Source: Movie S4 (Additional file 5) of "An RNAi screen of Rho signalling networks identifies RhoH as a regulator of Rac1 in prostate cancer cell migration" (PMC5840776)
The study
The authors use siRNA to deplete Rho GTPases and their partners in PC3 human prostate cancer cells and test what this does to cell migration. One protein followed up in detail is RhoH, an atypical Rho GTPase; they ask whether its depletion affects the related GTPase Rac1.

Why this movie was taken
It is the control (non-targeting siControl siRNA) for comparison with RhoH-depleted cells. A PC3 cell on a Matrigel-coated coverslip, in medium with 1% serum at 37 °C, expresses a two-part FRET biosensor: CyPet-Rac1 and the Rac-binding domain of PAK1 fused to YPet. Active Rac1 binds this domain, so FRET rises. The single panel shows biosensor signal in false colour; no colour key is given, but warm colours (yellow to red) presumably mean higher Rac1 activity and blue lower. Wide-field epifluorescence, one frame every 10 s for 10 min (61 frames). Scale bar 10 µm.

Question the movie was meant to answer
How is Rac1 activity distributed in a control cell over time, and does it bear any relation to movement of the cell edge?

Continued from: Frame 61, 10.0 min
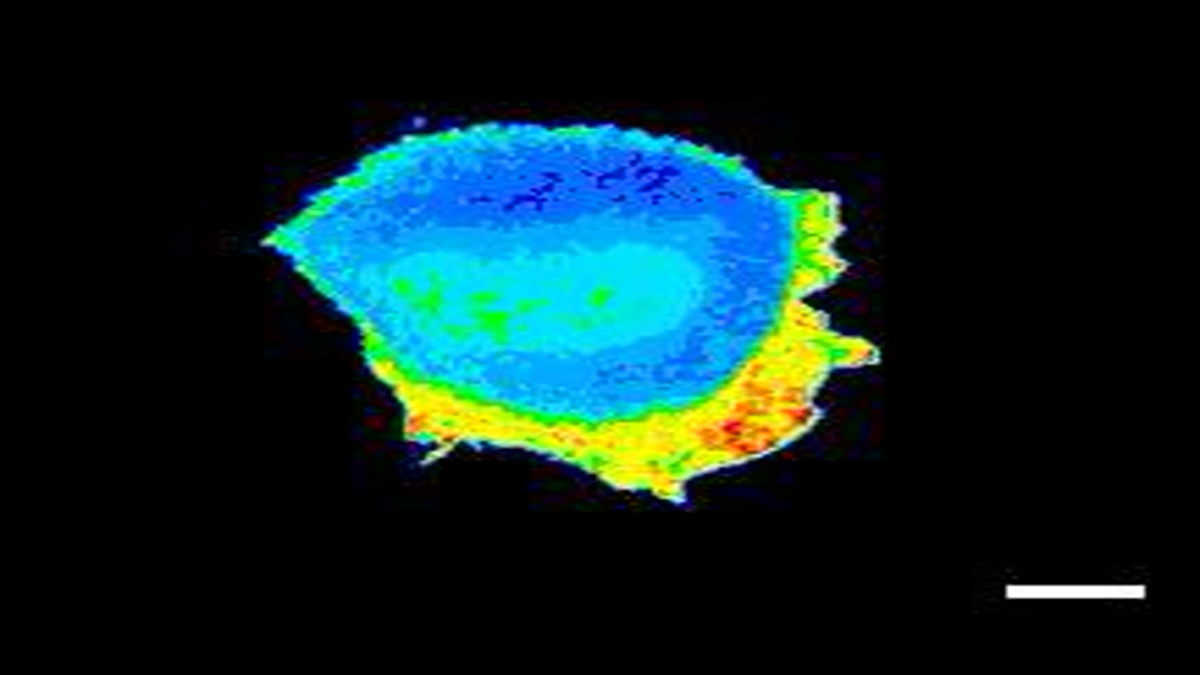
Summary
Rac1 is a membrane switch, turned on by GEFs and off by GAPs. In other migrating cells its active form drives WAVE- and Arp2/3-dependent branched actin that pushes the edge out. This PC3 cell keeps high FRET in a thin, ragged skirt throughout, while the perinuclear and opposite cytoplasm stays low, apart from brief brightening at the lateral tip near 2 and 4.8 min. Within that stable polarity, local activity is restless. A marginal band forms by 0.5-1.0 min, breaks into roughly minute-long patches by 2.3 min, and moves among lobes until activity rises across the lower skirt from 3.8 to 4.8 min. Lobes, spurs and spikes mostly extend and withdraw by 1-3 µm, probably as actin assembly competes with contraction, tension and adhesion. The recess beside the lowest lobe fills at 6.7-7.5 min, and the same stretch advances as a smooth arc at 8.8-10.0 min, both with high FRET. Allowing for frames that are stretched along one axis, the opposite margin has drawn in by about 4.5 µm, the nucleus has shifted 3-4 µm and the skirt's lowest tip 5-6 µm, all the same way. The cell has crept toward its high-Rac1 side at nearly 0.5 µm/min.

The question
The movie answers partly. Distribution is clear, if warm colours mean high activity: Rac1 activity is concentrated in the skirt at 0.0, 2.3, 5.0, 7.5 and 10.0 min, with shifting hot spots inside it. The relation to edge movement is real but loose. Along the skirt, the fifth of edge with the highest FRET advances at about 0.6 µm/min on average, against roughly zero for the lowest fifth, and FRET correlates weakly with edge velocity (r about 0.2-0.3), best when FRET trails by 10-20 s. Single sites differ: FRET leads at the lowest lobe's flank (3.8-4.5 min), rises with advance at 6.7-7.5 and 8.0-8.3 min, and falls with retraction at 5.7-6.3 min. Nearly a quarter of the hottest edge is retracting at any time, as at the hot lobe by 1.0 min, and a hot tip stalls at 7.5 min. One control cell cannot establish causation or any RhoH effect, and ratios at thin edges are prone to artefact [PMC8418531], as are unequal sensor chains.

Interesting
1. The opposite margin draws in steadily at about 0.45 µm/min with low FRET, while the skirt fluctuates. The lateral tip hardly shares the movement, so stage drift does not explain it. Rear contraction, perhaps through RhoA and myosin II, may be coupled to the Rac1-rich front. The displacement is fairly certain; the mechanism is a guess. Myosin imaging with acute ROCK inhibition would test it.

2. The lowest lobe's tip creeps less than about 1 µm from 6.3 min, while the nucleus moves about 2 µm, its FRET rises and falls, and neighbouring edges move. It may be an adhesion anchor. Confidence is moderate; paxillin imaging and local laser cutting would test it.

3. FRET leads advance at some sites yet trails edge velocity slightly overall. Elsewhere, Rac1-GTP rises before protrusion and dips at peak speed [PMC8942371], or peaks during protrusion with minimal delay in A431 cells [PMC10724141]. Rac1 may both start protrusions and reinforce new edge through adhesion feedback. Confidence is low, because the lag is near the 10 s interval and the signal comes from a compressed colour scale. Faster imaging, a single-chain sensor and photoactivatable Rac1 would test it.

